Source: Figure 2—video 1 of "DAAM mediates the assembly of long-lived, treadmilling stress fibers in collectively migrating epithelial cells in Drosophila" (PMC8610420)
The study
The authors film the follicular epithelium of Drosophila egg chambers, dissected from adult females and kept in culture medium. At these stages the basal surfaces of the follicle cells crawl together along a basement membrane that stays still. Each cell has parallel stress fibers (actomyosin bundles) across its basal surface, oriented along the direction of migration. The study asks how these fibers behave and how they are built.

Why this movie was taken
It is part of the basic description of stress fibers in living, untreated follicle cells, with the cell outlines visible (the figure gives stage 7). Two panels show the same field. Left: CellMask, a plasma membrane dye. Right: MRLC-GFP, the tagged regulatory light chain of myosin II, which labels stress fibers. Both are shown in greyscale. Near-TIRF microscopy, single plane near the basal surface, one frame every 20 s; the printed clock runs from 0 to 61 min. Scale bar 5 µm.

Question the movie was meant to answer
How do individual stress fibers behave over time, relative to the cells that contain them?

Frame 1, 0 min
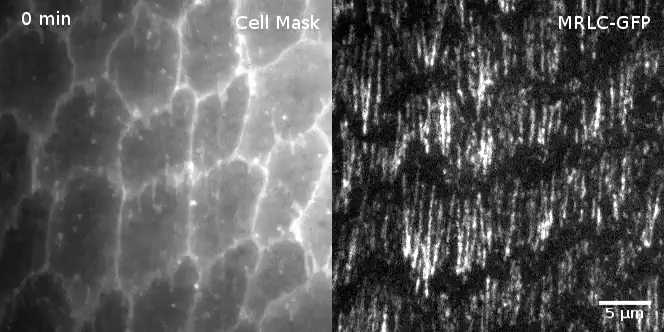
The follicular epithelium crawls as a sheet over its basement membrane, and each cell's basal surface carries a parallel array of contractile actomyosin bundles. From other work, these stress fibers are anchored to the matrix through integrin-based adhesions, while actin-rich protrusions at each leading edge reach beneath the cell ahead. Myosin II pulling on anchored bundles puts tension on the matrix. That poses a problem for a moving cell: a fiber held to a stationary matrix cannot simply be carried along with the cell. It might slide, be dismantled and replaced, or be remodeled at its ends, and following fibers against cell outlines should help separate these possibilities.

At the start the tissue is intact and its cytoskeleton is already aligned. CellMask outlines close-packed cells, many elongated along the axis shared by the fibers. MRLC-GFP marks many parallel fibers per cell in broken, beaded lines, suggesting that myosin is unevenly distributed along each bundle. Myosin-poor bands run across the tissue roughly where the front and rear boundaries of successive cells meet, so the arrays appear largely confined to individual cells. Fibers differ in brightness, probably reflecting differing myosin content. The fibers give the migration axis, but one frame cannot establish direction, speed or fiber lifetime.

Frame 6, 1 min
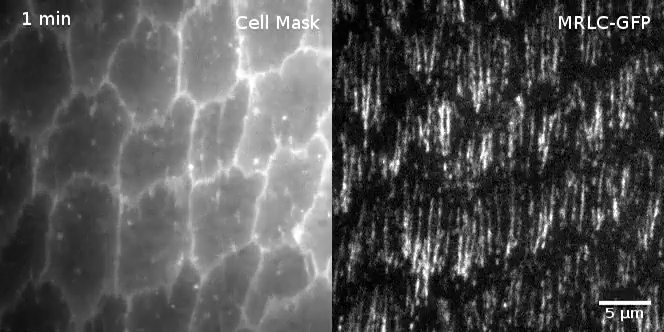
The sheet has begun to reveal its direction: CellMask outlines advance together along the fiber axis, by about half a micrometre in under two minutes. That makes the side they move toward the front. Much of the bright MRLC-GFP pattern stays recognizable and shifts less clearly than the outlines, as expected if matrix-anchored bundles are not simply carried forward, though the shift is still too small to prove this.

Myosin is already being redistributed. In one cell, a fiber brightens and its labeled portion extends forward by roughly a micrometre or more. Fine myosin speckles also appear in the formerly poor zone near the front of a neighboring array, while the rear ends of several fibers in the next cell ahead appear to draw forward. Myosin filaments are probably loading onto actin at the front while bundles lose material or contract at the rear. Brightening could instead be myosin recruitment to existing actin, because MRLC-GFP does not show actin itself.

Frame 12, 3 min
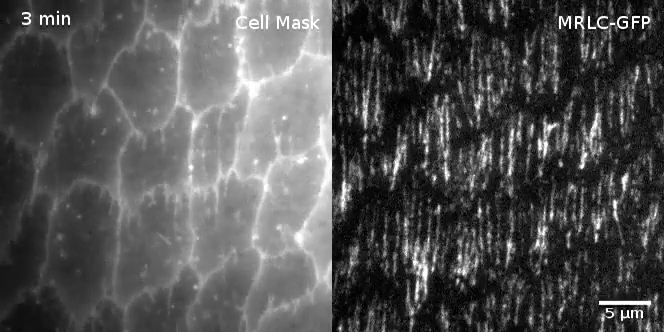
The fibers now appear to lengthen at the cell front while staying largely in place, which favors remodeling at their ends over being carried along whole. CellMask boundaries have advanced roughly another half micrometre. Over the same interval, one bright MRLC-GFP pair keeps its general position while one strand extends forward by about 1.5 µm, and its rear shifts much less. In a neighboring array, another fiber also gains myosin toward the front while the bright patch at its rear fades, so the signal shifts forward by gain and loss.

Myosin filaments are probably assembling on actin laid down behind the advancing edge, near new adhesions, though myosin spreading along older actin would look the same. Faint, fluctuating speckle near that front may be an early stage of this recruitment. A third fiber develops a bright, sideways-bent rear end, perhaps where tension or anchorage is becoming uneven, but it has not disassembled. Membrane fingers along several boundaries fit protrusive leading edges, although the dye alone cannot assign them to one cell.

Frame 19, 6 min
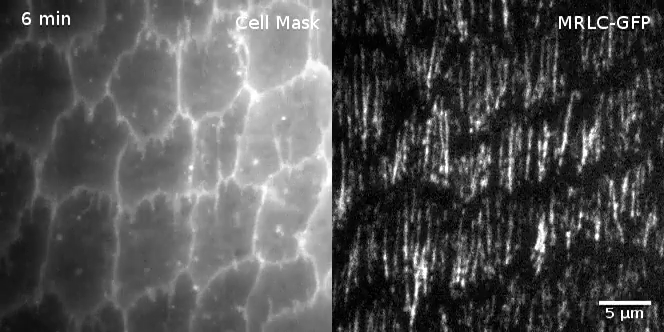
The stress fibers are being remodeled piecemeal while the cells crawl over them. CellMask outlines advance roughly another 0.5 µm, yet one fiber near a lateral cell border keeps both ends almost fixed. Its MRLC-GFP begins as a faint, broken streak behind an isolated bright spot. By about 5 min myosin has filled the gap, making a nearly continuous line, and the spot, which never moved forward, marks its front end. The spot may be myosin gathered near a front adhesion, with filaments then loading onto actin already linking it to the fiber; adhesions and actin are not labeled here.

Loss happens in parallel. The bent rear end noted earlier dims gradually while the more forward part of that fiber persists, consistent with rear disassembly, although myosin unloading alone would look the same. A neighboring fiber shows stronger myosin about 1 µm farther forward. Fibers in the same cell therefore gain and lose myosin independently, perhaps letting some hold the matrix while others are rebuilt.

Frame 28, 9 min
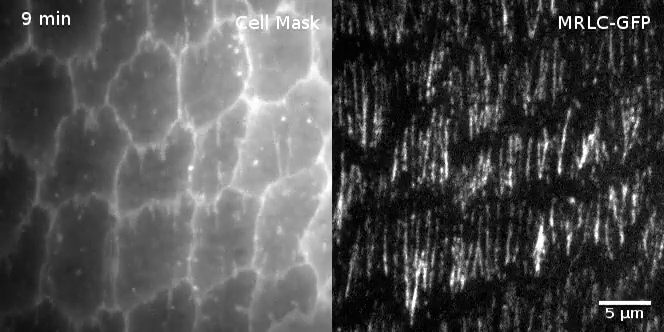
The stress fibers continue to turn over piecemeal, and the front ends of many stay pinned as the cells pass over them. CellMask boundaries advance roughly another 0.7 µm, about 0.22 µm/min, while several bright MRLC-GFP fibers keep their front tips in almost the same place. That fits anchorage to the immobile matrix, though no adhesion is labeled.

Other fibers gain length. The fiber whose front was marked by the spot fills in its broken front segment by about 8 min and reaches roughly 1 µm beyond that spot, while the faint hook at its rear nearly disappears, so gain and loss occur at opposite ends of the same bundle. Nearby, a loose fan of strands tightens into a narrow line ending at a fixed front tip. The strands may be drawn together by myosin, or the weaker ones may simply lose it.

In the cell ahead, just inside its rear boundary, myosin arching over the rear ends of some strands slides forward by about 1 µm, then condenses by about 8 min into a bright spot that holds its place. This is probably a rear end drawn in with the cell and then briefly caught, perhaps at a remaining adhesion.

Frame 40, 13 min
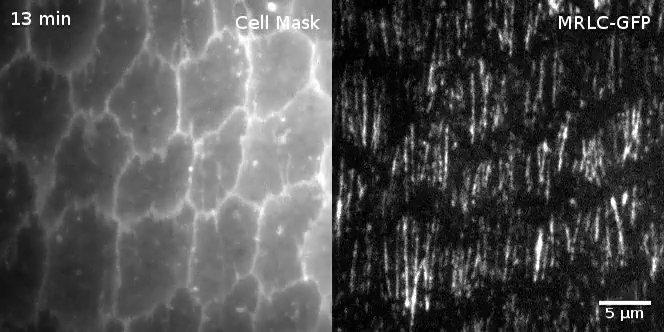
The cells keep shifting their fibers forward relative to the substrate by changing the ends, not by sliding whole bundles. CellMask boundaries advance roughly another 0.8 µm, while one long fiber keeps its front tip fixed and loses its faint, hooked rear, shortening by about a micrometre.

The two ends behave differently across the arrays. The MRLC-GFP pattern near fiber fronts stands still or creeps slightly rearward, whereas near the rears it slides forward at about 0.2 µm/min, close to the speed of the cells. So part of the rear retreat is real movement: the rear of each fiber is probably drawn in toward an anchored front by contraction as its anchorage slips, while disassembly or myosin unloading may account for the rest.

Near the rear of a neighboring cell, a bundle's MRLC-GFP brightens strongly at the rear by about 10 min and stays bright, while its front extends by about 1 µm. Myosin is probably concentrating near a rear anchorage before release. A dense, oblique bundle also loosens into several finer strands reaching farther forward; they may be splitting off or newly gaining myosin. The isolated rear spot stays put as its cell's rear boundary approaches.

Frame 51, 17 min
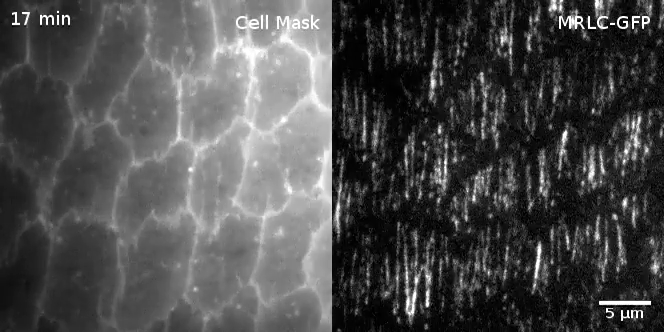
Fiber rears are being drawn in and lost, so whole groups of fibers shorten from behind as the cells move on. CellMask boundaries advance roughly another 0.8 µm, while one tilted fiber keeps its front end nearly fixed and loses over 1 µm behind a bright MRLC-GFP patch that stays put, so here the rear is dismantled or loses its myosin instead of sliding. In the cell ahead, the rear-brightened bundle shortens by a similar amount at the rear but gains less than 1 µm at the front. Nearby, a long fiber's swollen, myosin-rich rear end draws forward and then fades, largely between 15 and 17 min. Local contraction pulling a slipping rear anchor forward before it is released would explain this, though myosin unloading could contribute.

A tangled cluster near a cell front meanwhile resolves into a few straight, brighter lines, probably as myosin consolidates on fewer bundles.

The isolated spot at a cell's rear fades from about 14 min, just as that cell's rear boundary sweeps over it, without extending a line. This fits the last remnant of a rear anchorage being given up as the cell leaves it behind.

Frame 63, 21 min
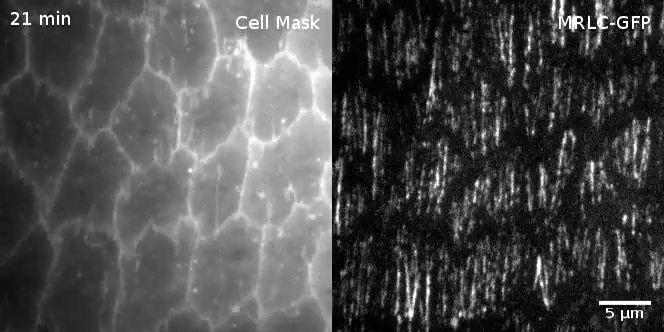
The cells keep replacing fiber ends as they advance roughly another 1 µm (CellMask), and one fiber shows rear loss and front gain together. Its MRLC-GFP rear end moves forward by more than 1 µm, while from about 19 min a second myosin strand diverges toward the front, extending about 1.5 µm beyond the old tip and turning a single line into an inverted V. The new arm could be actin growing from a new front adhesion, or myosin loading onto existing actin. A bright fiber pair in another cell meanwhile keeps its front tip fixed.

In the next row of cells, a fiber's rear end forms an arch between about 18 and 20 min, and its bright patch fades as a faint, beaded line of myosin appears ahead of its front. The rear end may be losing anchorage and buckling as tension drops, like the earlier hooks, but myosin bridging to a faint neighboring strand would look similar. A group beside it shortens from behind and thins toward one dominant line, again consistent with the rears being drawn in or dismantled.

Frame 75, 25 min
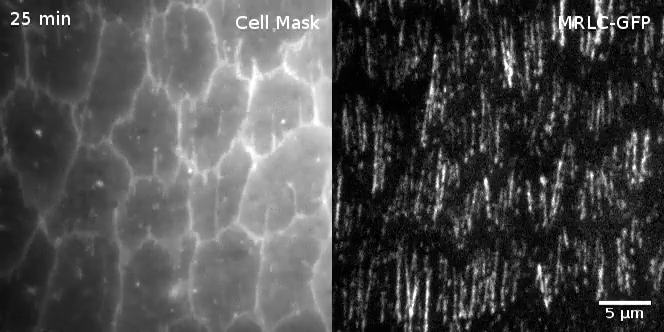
The cells advance roughly another 1 µm (CellMask), and the arched fiber is rebuilt faster than its cell crawls. Its returning limb fades to a weak remnant by about 22 min, leaving a straight, tilted MRLC-GFP line that reaches some 3–4 µm farther forward, and the rear then fades by 25 min. The front gain takes only a minute or two and follows the faint beaded strand already lying ahead of the fiber, so myosin is probably loading onto actin already there, or the fiber is joining that strand. The arch itself remains open to either reading, buckling or bridging.

Another fiber, farther toward the rear of the tissue, gains roughly 3 µm in front while its rear recedes, more gradually. In the inverted V, the front tip stays nearly fixed as the rear shortens. A converging pair likewise keeps its front tip in place but gains myosin just behind it, most clearly from 24 min, perhaps increasing contractile load near that anchorage.

In another cell farther ahead, a fiber's rear brightens by 24 min and stays bright, so myosin can concentrate at either end.

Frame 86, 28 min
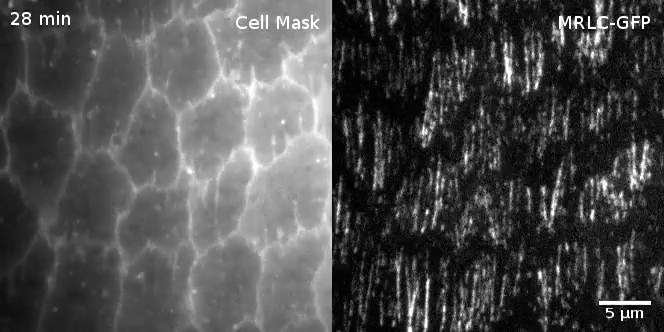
Rear loss and front retention continue, and myosin is also building up across one whole array. The cells advance by roughly another 0.8 µm (CellMask), while the converging pair keeps its front tip nearly fixed, again as expected for an anchored fiber. Beside the pair, in the same cell, an isolated MRLC-GFP spot ahead of one strand stays put while the gap behind it fills by 28 min, carrying that strand's front forward by more than 1 µm. This repeats the filled gap seen early on, and the spot again marks the fiber's new front end.

Two cell rows farther ahead, a short fiber with a myosin-rich rear at 25 min dims by about 27 min and loses roughly 1–1.5 µm behind, leaving a fainter oblique line toward the front. This fits myosin concentrating at a rear end before release, though unloading alone is possible. A long tilted fiber nearby fades at its rear and gains MRLC-GFP at its front end, which barely moves.

In a large cell of that same row, neighboring fibers brighten together by 28 min, and curved myosin bridges join some of their rear ends. Locally raised myosin activity may be cross-linking or drawing bundles together, or their rear anchorage may be loosening.

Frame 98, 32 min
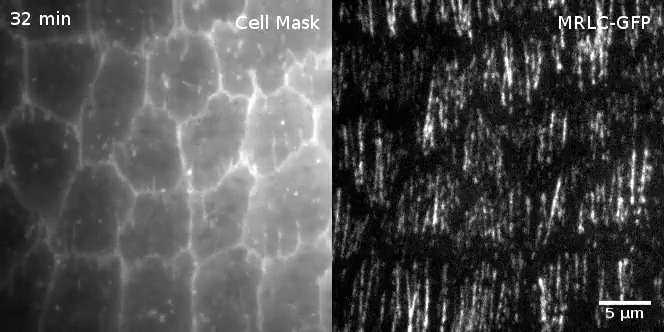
The fibers are moving forward by remodeling at both ends while the cells advance about another 1 µm (CellMask). In the rearward part of the tissue, one bright fiber dims at its rear, while a small MRLC-GFP spot appears about 1.5 µm beyond its front tip by about 30 min. The gap behind it begins to fill by 31 min, and by 32 min this has become a clear extension of about 2 µm. A close neighbor's front tip barely moves, so even adjacent fibers are remodeled independently.

In the next cell forward, a short fiber keeps its front tip in place, brightens and loses about 1 µm from its rear, as expected for front anchorage with the rear drawn in or dismantled.

Elsewhere an isolated myosin spot stays put while a strand fills in behind it by about 31 min. It repeats the earlier filled-gap cases, so some such spots probably mark a fiber's front end, perhaps near an adhesion.

The array with curved myosin bridges resolves into straighter, longer, parallel fibers. The bridges were therefore transient, and wholesale loss of anchorage now looks less likely than local reorganization under tension.

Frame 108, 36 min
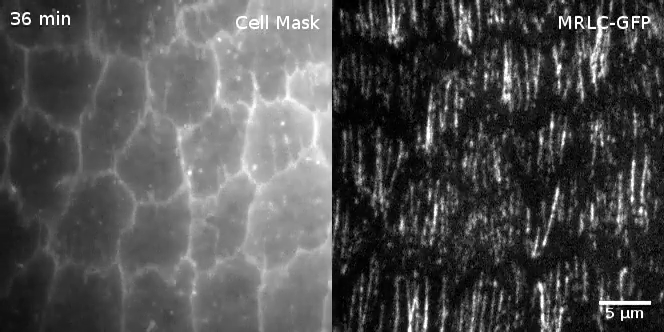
The cells build new fiber fronts close to their leading edges while the fibers' rears keep receding. CellMask outlines advance about another 0.8 µm. Beside a tilted bright fiber, a faint neighboring strand extends toward the leading boundary, and by 33–34 min MRLC-GFP brightens into a spot at its front tip, about 1 µm behind that boundary. The spot stays put, and by 36 min the strand behind it has strengthened into a short line running parallel to the tilted fiber, whose own rear recedes by about 1 µm with its front tip fixed. Because a faint strand already led to the place where the spot brightened, myosin is probably loading onto an actin link that was laid down first, with the spot near a new front adhesion; neither actin nor adhesions are labeled. This strengthens the idea that stationary spots near a leading edge mark fiber fronts.

Farther back in the tissue, a bright fiber keeps its front tip nearly fixed while myosin concentrates just behind it from about 34 min, probably increasing pull on that anchorage. The array beside it loses rear signal, leaving a few thinner lines.

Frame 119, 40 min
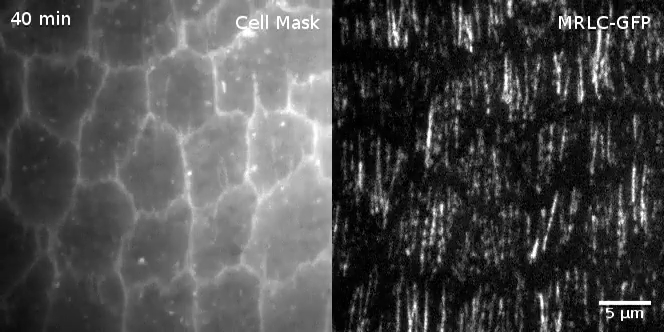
The fibers again move toward the front by changing their ends, while the CellMask outlines advance roughly another 0.8 µm. The short fiber newly built beside the tilted one is maturing: its MRLC-GFP brightens steadily into a distinct short line while its tip stays nearly put, and the tilted fiber's rear recedes by about half a micrometre. Myosin is probably loading onto an actin link already anchored at the front.

In the next cell row back, a bright fiber gains about 1.5 µm in front, beginning as faint signal by 38 min, and loses a similar length behind. Nearby, an array dims unevenly and forms a brief myosin bridge across its rear around 39 min, again suggesting transient coupling or slackening.

A faint spot ahead of another array becomes visible by about 38 min and stays in place without a clear line behind it; whether it marks a future fiber front is open.

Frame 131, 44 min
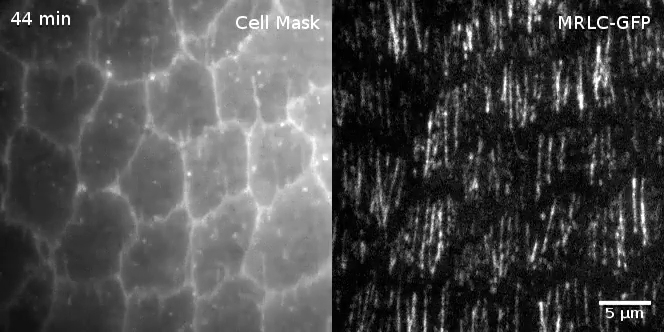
The cells advance about another 1 µm (CellMask) while forming at least one new fiber front and spreading myosin more evenly across several arrays. A spot ahead of one array, probably the one I left open, brightens in place at about 40 min. By 41–42 min MRLC-GFP fills in behind it, making a line that persists to 44 min. This fits myosin loading onto actin linked to a new front adhesion, although myosin spreading along an older filament is not excluded.

The short fiber beside the tilted one keeps its front tip in place and dims. The tilted fiber also dims as its rear recedes by almost 1 µm with a nearly fixed front. The two remain separate parallel lines, so myosin is leaving both, perhaps to load elsewhere in the array.

In two other arrays, a single bright fiber weakens as parallel neighbors gain myosin and sharpen. Myosin probably exchanges between bundles, sharing load. Another fiber extends its front by about half a micrometre, brightening there around 43 min.

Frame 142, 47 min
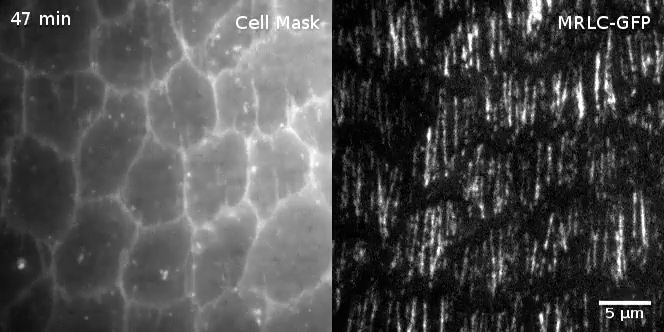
The cells advance about another 0.7 µm (CellMask), and a tangled myosin cluster is sorted into separate fibers as it is remodeled. At 44 min one cell's MRLC-GFP forms a dense mesh; from about 46 min it separates into a long, straight bright fiber and a fainter, oblique strand beside it. The rear of the long fiber recedes by almost 1 µm. Myosin is probably consolidating on fewer bundles, or cross-links between them are being lost.

In the same row, a bright fiber gains up to 1 µm at its front, mostly by 45 min. Its tip then barely moves as the rear shortens, suggesting extension to a new anchorage followed by a hold.

In the next array forward, one fiber keeps its front tip fixed while its middle fades, leaving myosin concentrated near the front. A neighbor instead stays brightest at its rear from 45 min. A third loses its bright patch as several faint strands even out around it, so load is probably being redistributed within the cell.

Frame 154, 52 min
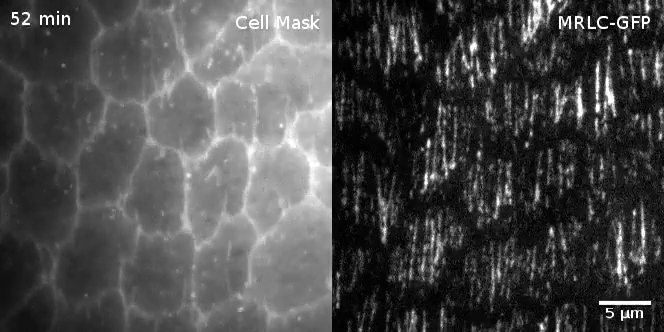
The stress fibers keep shifting toward the front by piecemeal remodeling while the cells advance roughly another 1 µm (CellMask). One bright fiber grows forward as beads: isolated MRLC-GFP spots line up ahead of its old front from about 49 min, and by 52 min they form a broken line reaching some 2–3 µm farther, as expected if myosin loads patchily onto actin already there. A neighboring array dims while small spots appear beyond its front, so new ends may be starting there, though no continuous lines have formed yet.

In the next cell, a bright rear patch shrinks to a spot as its fiber's front tip barely moves. Myosin briefly bridges the front ends beside it at about 49 min, then settles into separate bright tips along the oblique leading boundary. Such bridging can therefore occur at fronts as well as rears, perhaps as new ends are sorted onto separate anchorages.

A meshed, curved group nearby straightens into parallel strands from about 50 min, with myosin strongest near the front, another transient tangle resolved without loss of the array.

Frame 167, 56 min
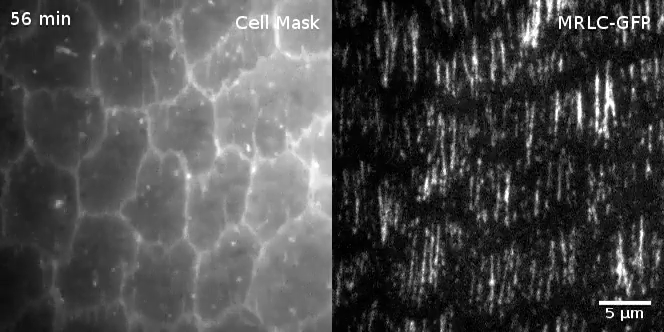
The cells finish building at least one fiber front and then extend it, while advancing roughly another 1 µm (CellMask). One of the MRLC-GFP spots left ahead of the dimming array now becomes part of a fiber: by about 53 min a nearly continuous line reaches back from it to the older strand. Fainter myosin then appears beyond that spot, and by 55 min the fiber reaches about 1.5 µm farther forward, while its rear recedes by about 1 µm. So a spot need not mark a final front end; it can be an intermediate site, with myosin probably loading stepwise along actin that reaches newer adhesions near the leading edge.

In the neighboring cell, the fiber that grew forward as beads consolidates, and from about 54 min a myosin bridge joins its front to that of the bright fiber beside it. A second bright pair in the same cell keeps a bridge across its rear ends, which weakens but persists for several minutes. Bridges can therefore couple either end.

In a more rearward cell, a crowded group resolves into two brighter fibers reaching about 1.5 µm farther forward. In the row ahead, one bright front patch dims while a neighboring fiber stays strong, again suggesting independent turnover.

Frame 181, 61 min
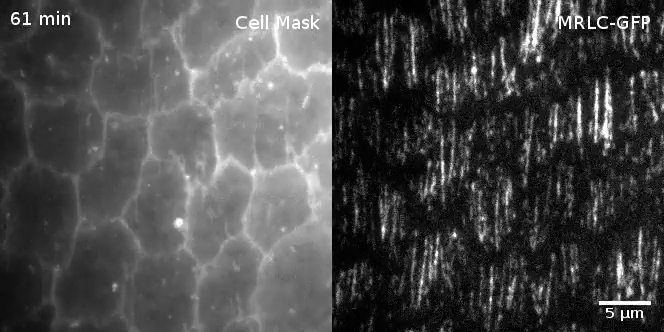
The cells advance another 1 µm (CellMask), and a neighboring set of bright fibers moves forward with them by remodeling. MRLC-GFP retreats by about 0.5–1 µm at their rears, while several fronts gain about 1 µm or more, one as a faint tail that thickens by 60 min. In the brightest pair, the myosin bridge between the fronts collapses by 58–59 min into a bright patch on one fiber, which also has a side strand splaying from it; by 61 min they are two straight lines, one strongest near its front. The strand probably merged into the main bundle, or lost its myosin.

In the cell behind, a hooked myosin cluster appears at the fiber fronts by 58 min and extends about 1 µm, probably new ends being built.

The sheet has now crawled over 13 µm, more than a cell length. Followed within their moving cells, several fibers have kept their place in the array for 40–50 min, while the cells covered about 10 µm, more than those fibers' own lengths. These fibers therefore outlived the ground they first stood on, as expected for treadmilling by gain in front and retreat behind. Others faded or changed within about 10–20 min, so lifetimes vary.

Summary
Follicle cells crawl together over a stationary basement membrane, and myosin-bearing bundles in each cell probably pull on matrix adhesions. The sheet moved at 0.2–0.3 µm/min from 0 to 61 min, fastest at the start, over 13 µm in total and more than one cell length, yet the cells followed kept aligned arrays. Fibers achieved this piecemeal. Front tips often stayed nearly fixed while MRLC-GFP receded from the rear (6–17 min), and new myosin appeared ahead of other tips (3, 21–25, 32, 40, 52–61 min). Many fronts advanced in steps: a stationary spot appeared up to 2 µm ahead, then a line filled in behind it (6, 28, 32, 36, 44, 53 min). Throughout, the myosin pattern stood still or crept slightly rearward near fiber fronts, but slid forward near the rears at about 0.2 µm/min, almost the cells' speed. Tangles, hooks and bridges formed and usually resolved into straight fibers (28–32, 44–52, 61 min). Probably, actin extends to new front adhesions, myosin loads onto it, and contraction draws in a slipping rear that is then dismantled, although neither actin nor adhesions are labeled.

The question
Individual fibers are neither carried along rigidly with their cells nor left behind. The front half of a fiber stays with the matrix while the cell passes over it, its rear moves with the cell, and new length is added in front (21, 32, 40, 53–61 min). Within a moving cell the fiber therefore keeps its place, which fits treadmilling. Several fibers could be followed for 40–50 min, while their cells traveled about 10 µm, farther than the fibers are long, so a fiber can outlast its original substrate position. Others faded within 10–20 min. The full range of lifetimes is not settled, because fibers branch, merge, fade and leave the field. Nor can myosin loading be distinguished from actin assembly.

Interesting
1. Stationary myosin spots often precede a front extension, sometimes with a faint strand already leading to them (33 min), and one became an intermediate site (53–55 min). They may mark young adhesions linked to actin before myosin arrives. I am moderately confident; a companion movie with labeled paxillin shows adhesions at fiber fronts staying fixed. Imaging MRLC with paxillin and actin would show the order of arrival.

2. Fixed fronts with sliding rears imply that each fiber shortens along its length while it grows in front. I am fairly sure of the motion; contraction against a slipping rear adhesion is the likely cause, and the paxillin movie does show rear adhesions sliding. Acutely lowering myosin activity while tracking both ends would test it.

3. Myosin bridges and tangles at fiber ends resolve within minutes into separate straight fibers, and neighboring fibers remodel out of step while their cell advances steadily. Bridges may sort bundles onto anchorages or signal local slackening. I am fairly sure of the asynchrony, much less of any coupling or load sharing. Laser-cutting one fiber and watching its neighbor recoil would test it.

